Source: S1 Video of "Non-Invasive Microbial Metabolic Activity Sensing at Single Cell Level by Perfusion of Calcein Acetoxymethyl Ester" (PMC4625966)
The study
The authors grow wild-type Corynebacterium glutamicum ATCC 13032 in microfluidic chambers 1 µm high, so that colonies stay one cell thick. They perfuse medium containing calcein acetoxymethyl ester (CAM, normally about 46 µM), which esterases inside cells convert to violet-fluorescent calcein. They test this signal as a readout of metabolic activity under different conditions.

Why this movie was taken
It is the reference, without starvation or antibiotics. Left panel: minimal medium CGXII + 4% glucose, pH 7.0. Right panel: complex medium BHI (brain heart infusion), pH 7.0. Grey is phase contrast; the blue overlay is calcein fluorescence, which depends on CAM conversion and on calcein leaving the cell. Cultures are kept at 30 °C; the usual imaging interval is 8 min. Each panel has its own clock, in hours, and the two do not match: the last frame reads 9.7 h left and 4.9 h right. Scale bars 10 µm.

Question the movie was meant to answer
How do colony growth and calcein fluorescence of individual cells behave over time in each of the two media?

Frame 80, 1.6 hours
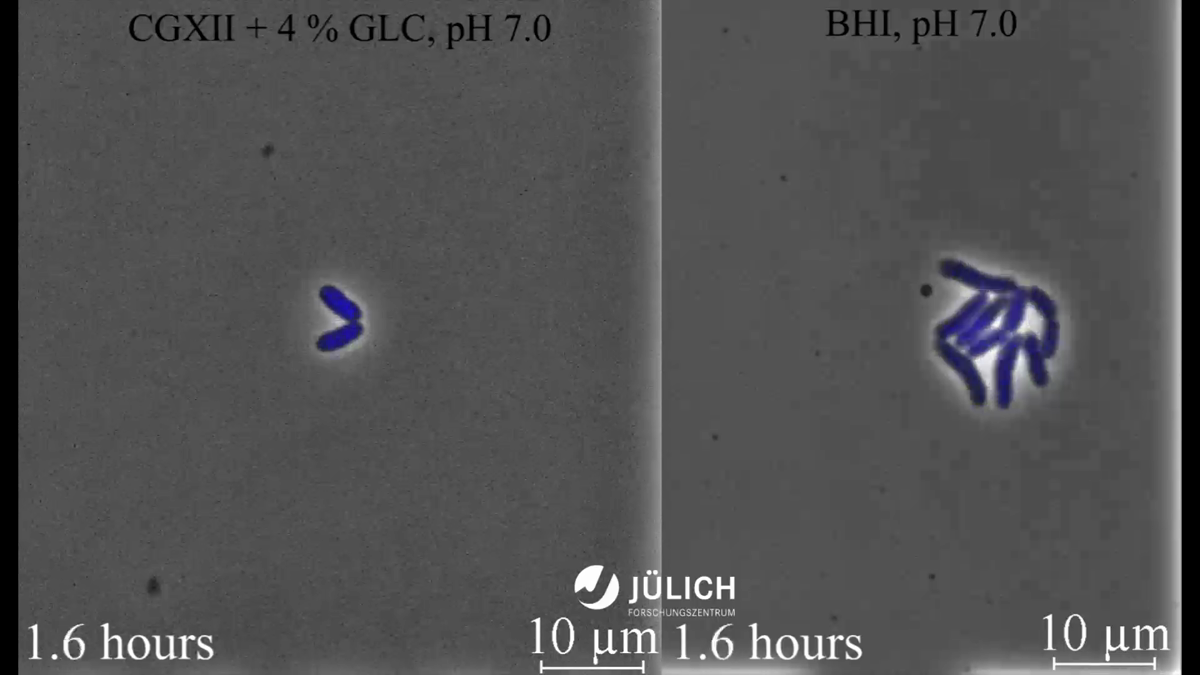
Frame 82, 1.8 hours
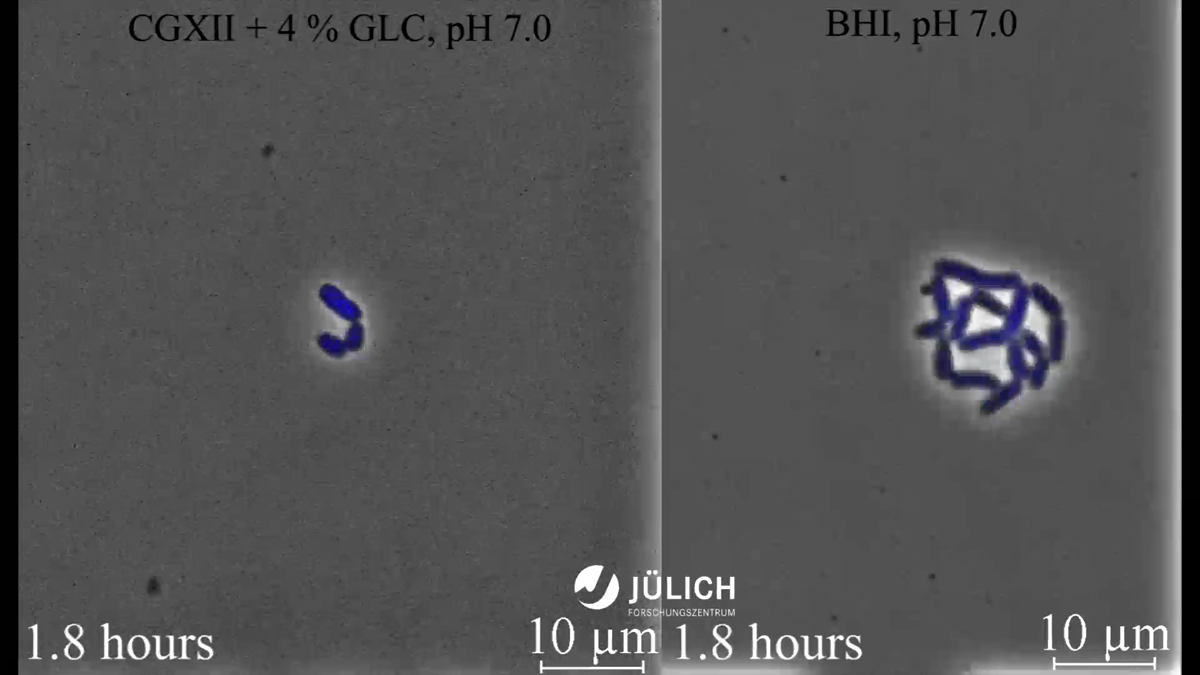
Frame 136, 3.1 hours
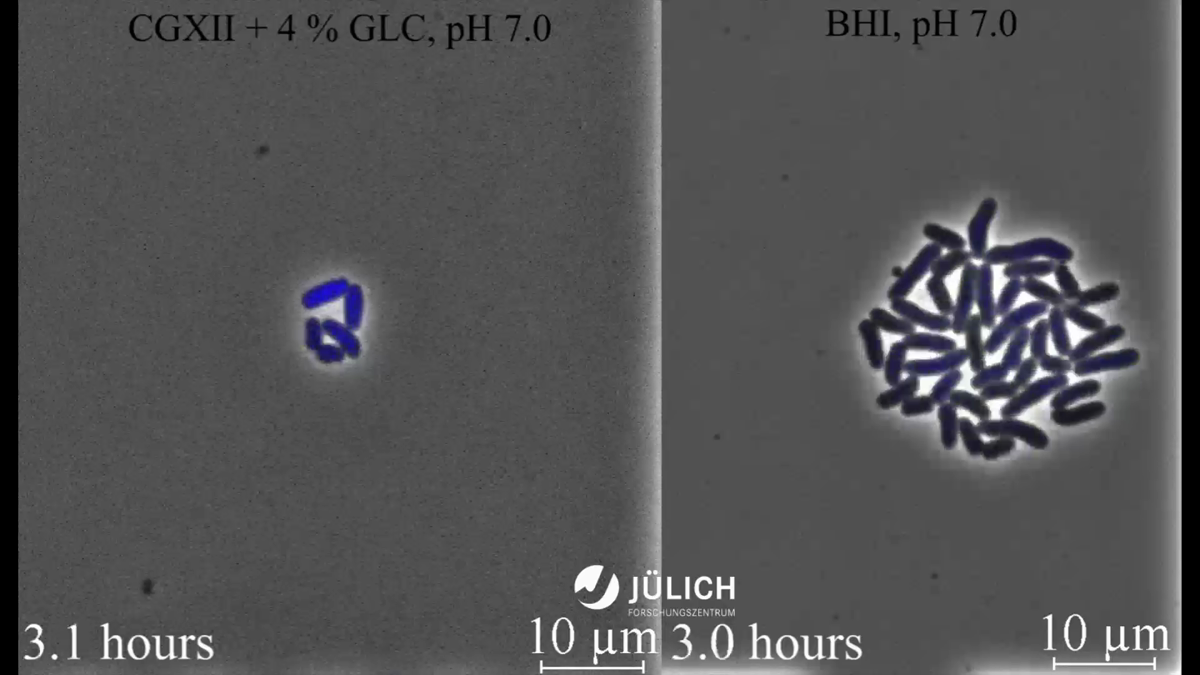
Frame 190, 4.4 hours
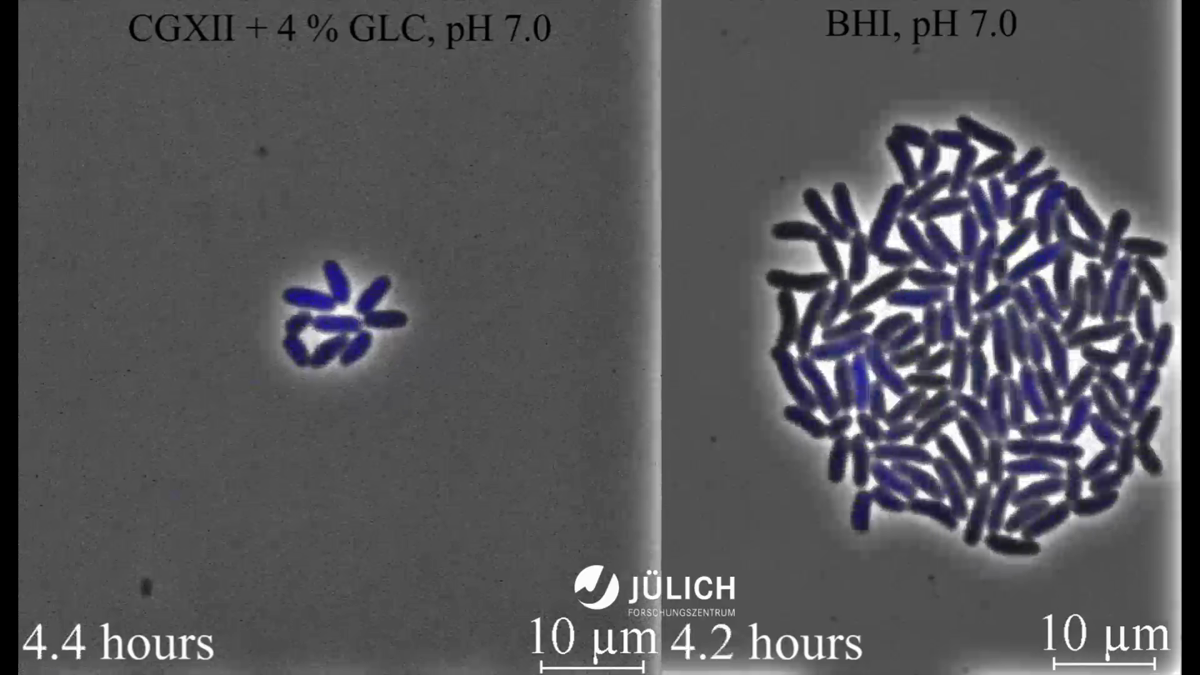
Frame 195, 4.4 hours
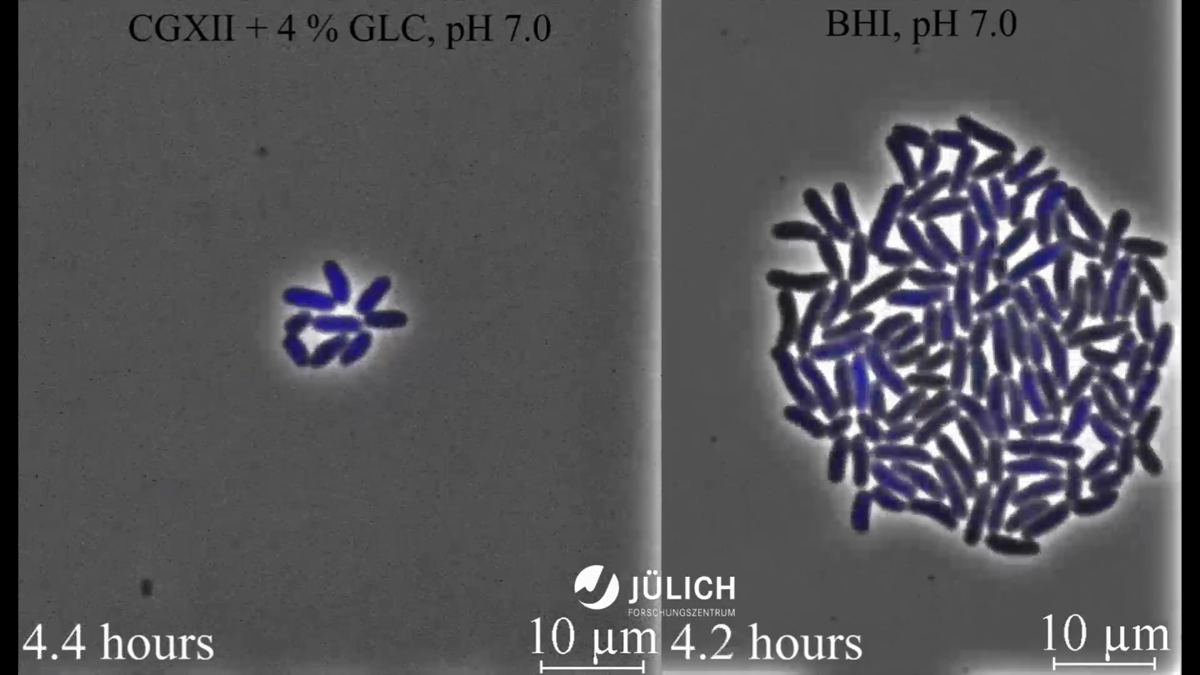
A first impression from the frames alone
Calcein may rise and fall with the cell cycle on glucose. Seen: the undivided upper founder looks bright at 2.0 h and its daughters dimmer after division by 2.3-2.4 h. Those daughters brighten by about a third by 2.9 h while elongating, then dim around their own division by 3.7 h. Left rim rods also brighten before snapping. Concentration should not fall merely because cytoplasm is partitioned. Inference: envelope permeability, exporter content per volume, or new-pole remodelling after snapping may change through the cycle. Shared fluctuations in focus or CAM can mimic this while cells are synchronous.

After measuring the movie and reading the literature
Calcein often dims when glucose-grown bacteria divide
In three small bacterial colonies, calcein dimmed by about a tenth at most divisions (in 35 of 49 after correcting for changes shared with neighbouring cells), a pattern the authors already describe in their text for this very movie.

What could not be shown comes first. The two later examples, the left-rim rods and the central rod, do not confirm the cycle. A rim rod brightens while elongating, but its dimming after the snap could not be measured; the central track dims and recovers while it lengthens. There is no constitutive dye, so the decisive control cannot be run. The rich-medium panel was tried and gave too many false splits to judge.

What is seen is a modest tendency. In the early glucose colony the upper founder is bright before division and its daughters dimmer; one daughter then brightens by 60%, the other by 16%, and the cells born from both are dimmer again. Much of that swing is shared by the whole, nearly synchronous colony. Aligning cells to the snap and dividing by the other cells of the same frame leaves a smaller effect: 14 of 19 divisions dim in this movie, median 0.90, against 1.016 in non-dividing cells. In late, staggered divisions it is 10 of 15, p=0.048, and that depends on removing four false splits by eye. S5 agrees (15 of 21, p=0.04), mostly after its switch to PCA-free medium; S6 does not reach significance (6 of 9, p=0.36). Together 35 of 49 divisions dim, median 0.94. Fourteen do not.

The cause is untested. In the snap interval, over 54 divisions, core signal is 0.88 and the daughters' summed calcein 0.97 of the mother's. A large sudden escape is therefore not supported, and the paper's efflux constant is too slow to give it. Paused accumulation with continued area growth fits, but the extra area growth itself is not significant (p=0.06), and optical loss in shorter rods could supply a similar-sized fall. Changed permeability, exporter content or new-pole remodelling are neither shown nor excluded.

The observation is already in the source paper. Its Results, introducing this movie, say that single-cell fluorescence increases until division and that the smaller daughters are dimmer than the mother. Fig 3F gives a colony-average relation with cell area; the glucose reference in Fig 7A is a colony mean only, and no figure I opened aligns cells to division. Only the alignment, the correction and the balance of total calcein are added here. Fission yeast offers a related precedent, a density drop at cell birth. Interest is low, because the authors reported the pattern themselves and this movie cannot identify its cause.

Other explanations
Optics and geometry: shorter rods lose edge light. Simulated fall from 4.4 to 2.2 um is 0-5% in the core and 5-9% in the whole-cell mean, comparable with the normalised 6% pooled effect, and colour compression was not simulated. As main cause: about 30%. Test needed, a constitutive dye, is unavailable.
Export burst or leaky new pole (first reader): a large loss is not supported (total 0.97), a small one is not excluded, particularly with main at 0.92. About 15%; permeability, exporters and pole remodelling are all untested.
Shared lamp, focus or CAM change: drives much of the early swing (colony mean 77>106>59, frames 108-180); not the sole cause, since normalised ratios stay below non-dividing controls in main (P=0.004) and S5 (P=0.02), but not S6 (P=0.17). About 10%.
Segmentation or event-selection artefact: about 5%; false splits diluted the effect, but curation was by eye and unblinded.

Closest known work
PMC4625966 (opened), the source: same observation, same movie, stated in words. Left as new: only the division-aligned numbers, correction for shared changes and a total-calcein balance; the biological statement is not new.
PMC8221806 (opened, passages): fission yeast dry-mass density rises through mitosis and cytokinesis and drops within about 5 min of daughter separation as the septum bulges. Similar time course; different organism and quantity, with a mechanism that I could not show here.
PMC5007472 (opened, passages): same group, calcein counterstain in C. glutamicum; no cell-cycle trace in the passages found.
PMC9173744 (opened, passages): E. coli drug probes, growth and accumulation, normalised by cell size; no division-aligned cycle in the passages read.

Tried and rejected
First segmentation missed cells, replaced. Strict tracking left 7 divisions; relaxed criteria let in false splits, removed by eye in main and S6 (two dropped). Brightness against length inside a frame: no consistent sign. Codec keyframes as source of the steps: rejected, steps fall at acquisitions. Rod geometry: partial cause only. Large export burst: not supported. BHI panel: run, too many false splits to judge. Named rim and central rods: traced, not confirmatory. Not done: S2 quantification, frames after 354 of the glucose panel, blinded curation.

